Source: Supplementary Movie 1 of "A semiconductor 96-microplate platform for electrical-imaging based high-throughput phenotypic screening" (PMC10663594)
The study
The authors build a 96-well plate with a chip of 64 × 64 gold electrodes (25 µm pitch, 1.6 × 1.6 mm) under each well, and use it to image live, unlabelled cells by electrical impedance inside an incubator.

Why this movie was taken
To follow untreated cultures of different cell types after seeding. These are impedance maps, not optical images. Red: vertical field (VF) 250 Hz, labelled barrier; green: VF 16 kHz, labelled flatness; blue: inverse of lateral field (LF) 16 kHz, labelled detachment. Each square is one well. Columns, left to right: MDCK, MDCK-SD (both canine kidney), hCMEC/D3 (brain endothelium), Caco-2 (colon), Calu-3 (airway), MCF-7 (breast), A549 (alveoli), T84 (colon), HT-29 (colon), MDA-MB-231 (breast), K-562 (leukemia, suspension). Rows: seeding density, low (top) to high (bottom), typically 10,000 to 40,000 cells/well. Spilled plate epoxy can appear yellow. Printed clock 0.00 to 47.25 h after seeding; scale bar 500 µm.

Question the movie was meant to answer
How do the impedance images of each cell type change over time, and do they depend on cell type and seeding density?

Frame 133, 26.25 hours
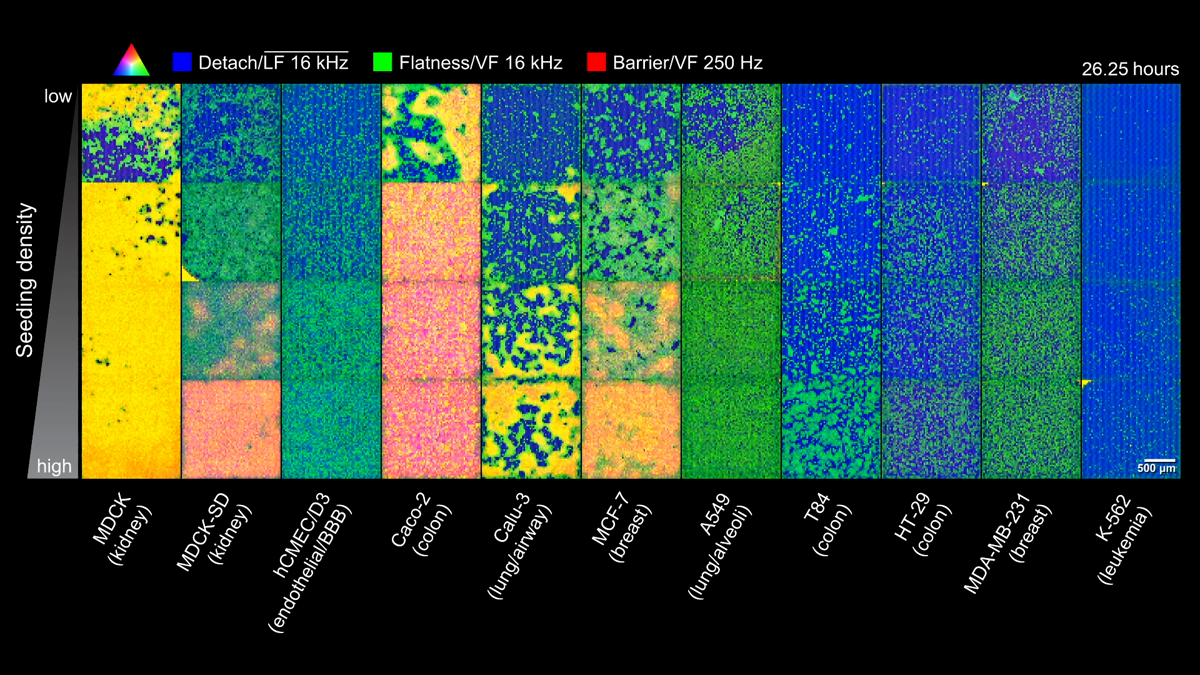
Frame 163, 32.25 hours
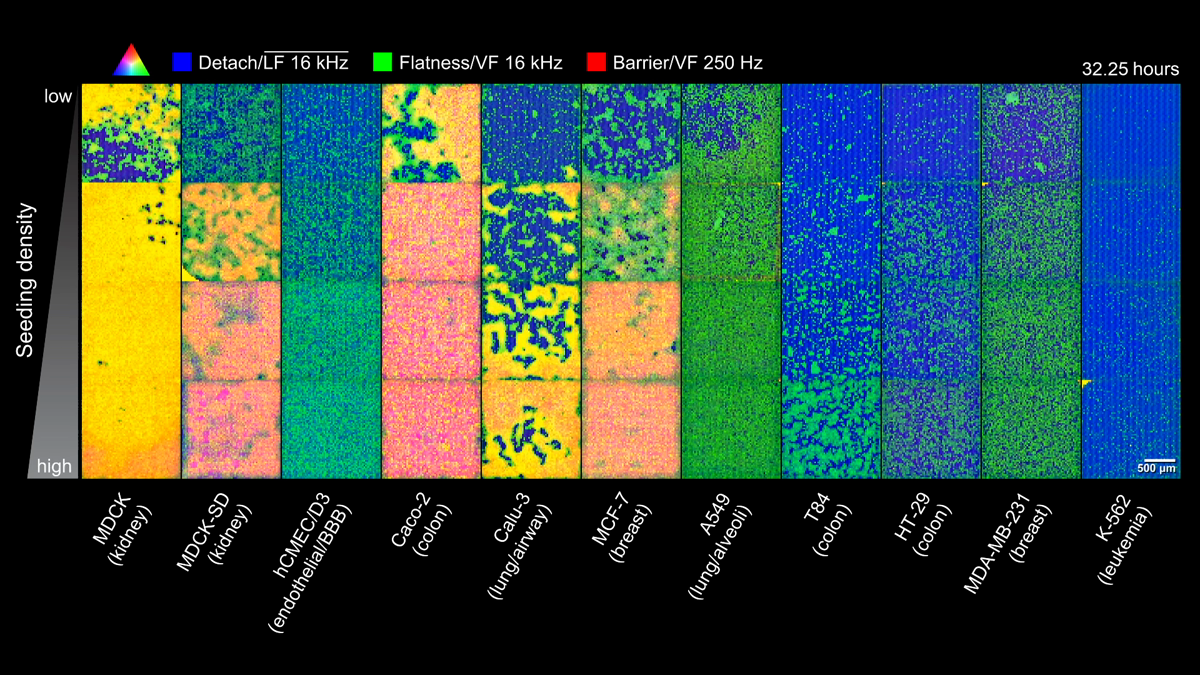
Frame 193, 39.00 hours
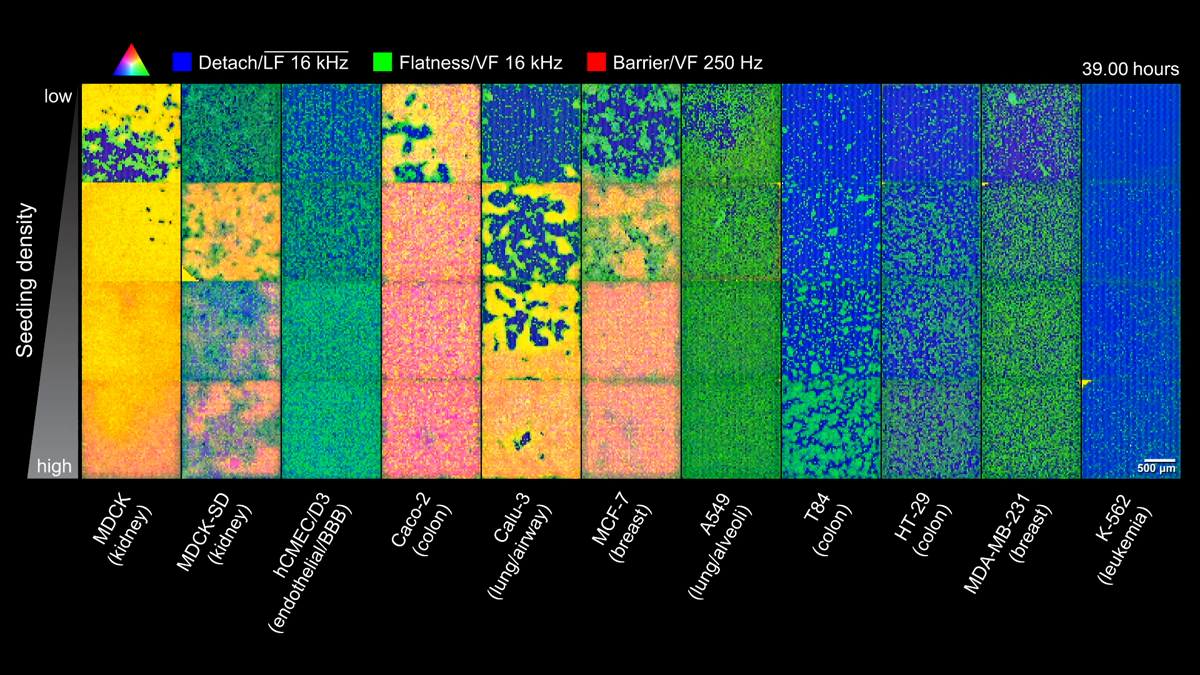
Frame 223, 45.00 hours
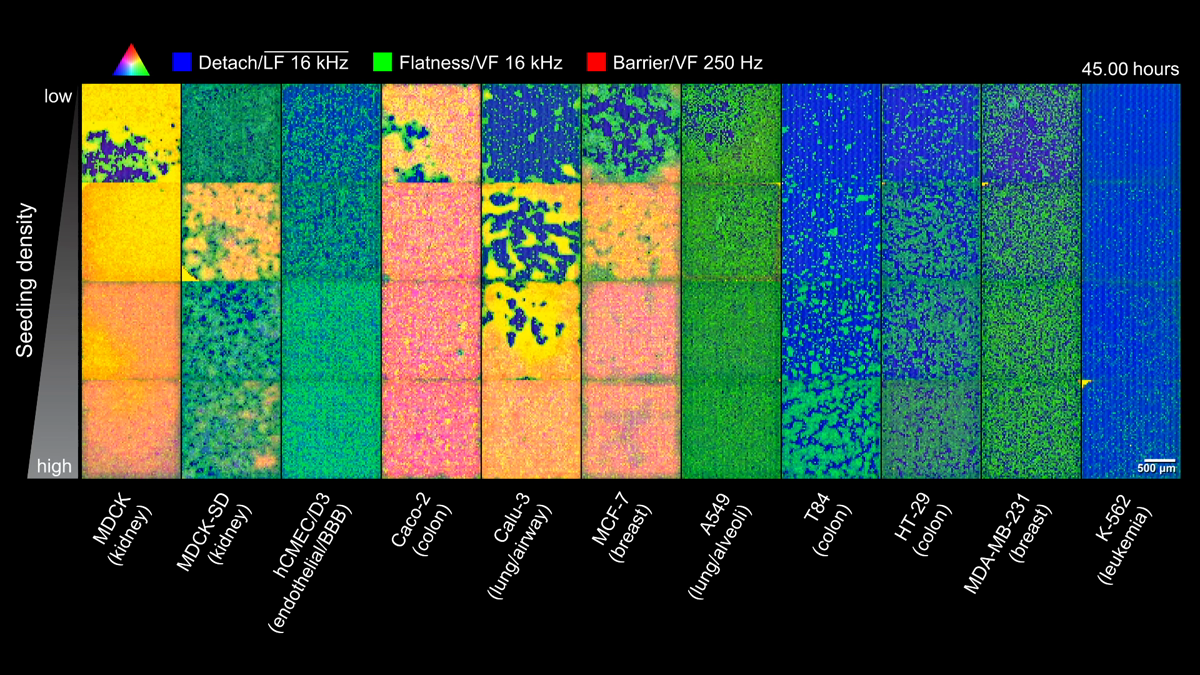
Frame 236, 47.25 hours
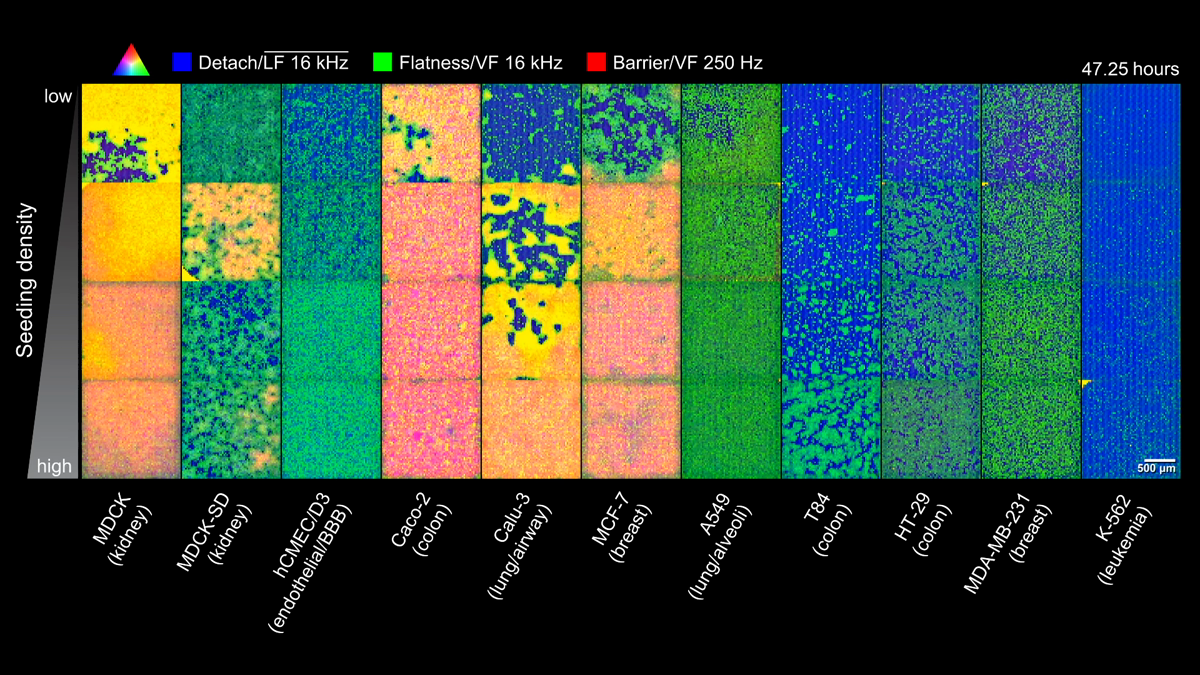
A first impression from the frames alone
MDCK-SD barrier failure has two phases: diffuse lifting, then flatness recovery between discrete bare spots. In the frames, the second-densest well first turns diffusely toward detachment while some barrier remains and flatness falls (about 35-39 h). From about 42 h, flatness rises again across most of the well while sharp detachment spots appear and enlarge. The densest well seems to follow later. Simple progressive cell loss would not be expected to restore flatness. Inference: the sheet may lift over pooled fluid or contract, tear or collapse at many points, and the remaining cells may then settle and re-spread around the holes. Partial death followed by spreading of survivors is an alternative. The notes describe loosening and spots but not the flatness recovery.

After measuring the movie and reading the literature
Kidney sheets loosen, re-settle, then open holes
In the two densest of four wells of one dog-kidney cell line, the cell sheet first loosens and leaks, then its flatness and attachment signals partly recover while many small gaps open; the paper's supplementary graphs already show this average course, but the passages we read do not discuss it.

What could not be tested comes first: there is no optical image, death dye or ion-transport block, so the cause is open. Also, the paper already plots the main signal.

In 2 of 4 MDCK-SD wells the sheet does not simply disappear. In the second-densest well a strong barrier forms by 30 h. Attachment and flatness then fall up to 39 h while the barrier drains away (half lost at 38 h). From 39 h attachment and flatness rise together, movement returns, and dark spots appear, enlarge and merge, reaching 21% of the well at 47 h. The two sparser wells do not show it.

The first reading needs three changes. Recovery begins at 34-39 h, before 42 h. It is modest: over all electrodes +3.7 levels from 39 to 42 h, with 60% of electrodes rising, and by 47 h the whole-well value is lower again because of spots. And the densest well follows only for barrier loss and spots; its flatness minimum comes first, at 34 h. There flatness rises +8.1 from 35 to 43 h while spots cover about 1.5%. That early rise is the best evidence that recovery is not merely survivors filling visible holes, or an average over what is left.

The proposed refutation fails. Supplementary Fig. 6 shows the raw 16 kHz vertical signal dipping near 34-38 h and rebounding in replicate wells at 30,000, 40,000 and 50,000 cells, with a rebound in attachment and movement and a fall in confluence. The passages read do not discuss it.

Parental MDCK differs. Nine untreated or DMSO wells, measured as two pools, lift and lose barrier but stay covered and never regain flatness up to about 72 h. High-dose gefitinib in parental cells does combine spots, lost barrier, raised flatness and raised movement, so injury with spreading can look similar.

My preferred account, about even odds, is that a leaking sheet settles back and its cells flatten and move while cell area is lost. Impedance changes are seen; fluid, its release and the cause of the spots are inferred. 'SD' may mean superdome, selected for large domes, but the paper does not say so. Partial death with survivors spreading is a serious rival. Contraction is less likely, since remaining cells become flatter. Counting against a 'domes burst into holes' story, spot sites are only weakly predicted by earlier lifting, and early spots in the densest well are only about half persistent. Related work covers contractile detachment and holes on soft substrates. What is left as new is the spatial order, in two wells.

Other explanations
1. Partial death or extrusion with survivors spreading (about 35% as main driver; may act together with the lead). For: confluence drops, movement rises, and 50 uM gefitinib in parental MDCK shows lost barrier, raised VF 16 kHz, raised movement and falling confluence in the replicate traces. Against: flatness rises in the densest well from 35 h with few spots; extrusion without visible gaps is not excluded. In the movie's colours gefitinib flatness of covered cells dips to 190 (f260), recovers to 218 (f360), then falls to 175, so the match is incomplete.
2. Contraction or tearing (about 10%). For: many points that enlarge; MDCK sheets can detach by contractility. Against: remaining cells get flatter, also beside spots (145 -> 154, later 148).
3. Survivorship in averaging: contributes to covered and fixed-set values and to the paper's cell-masked medians; cannot explain the all-electrode rises of +3.7 and +8.1.
4. Display scaling or by-product of falling barrier (<5%). Raw VF 16 kHz rises in Supplementary Fig. 6 (read by eye, 40k about 2.1 to 3.4, 50k about 2.0 to 4.2, x10^6); dG against dR rho is +0.29 and +0.37.
5. Medium exhaustion or change as trigger: cannot tell.

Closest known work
Nearest: PMC10663594 (source, opened): plots the recovery and confluence drop as well averages, without explanation in the passages read. Left as new: only the spatial order in 2 wells.
PMC3209442 (opened, passages): superdome MDCK selected for large domes; no time course of failure.
PMC6398478 (opened, passages): MDCK sheets detach from curved alginate walls by contractility, blocked by blebbistatin; different geometry, no such recovery in the passages read.
PMC13469578 (opened, passages): model of spontaneous holes, citing MDCK on soft gels (Sonam et al. 2023, PMC7614076, not opened); no impedance or prior lifting in the passages read.
PMC10690596 (opened by word search, no match for collapse, deflat, rupture, flatten): domes.
PMC11525174, PMC6934680: seen only as search abstracts.
No paper with this three-signal sequence was found; older dome literature is poorly covered.

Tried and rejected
Display or clipping artefact for flatness: rejected. Whole-well mean alone: misleading late because of spots. Selection by final state: biased, so all-electrode early intervals used. Barrier-matched electrodes (R<60, non-spot at end) rise +20 to +27 from 38-40 h in the second-densest well but carry that bias. Spots as former domes: weak only. Parental MDCK as repeat: negative in 9 of 9 wells as pools; the same spot measure does find spots in gefitinib, paclitaxel and cytochalasin wells (hours there are interpolated and up to about 4 h off the printed clock). In Movie 2 all groups show a brief 1-2% 'spot' value at f200, when overlay text is the likely cause. Not tested: phase, confocal, dyes, transport block, medium-change timing.

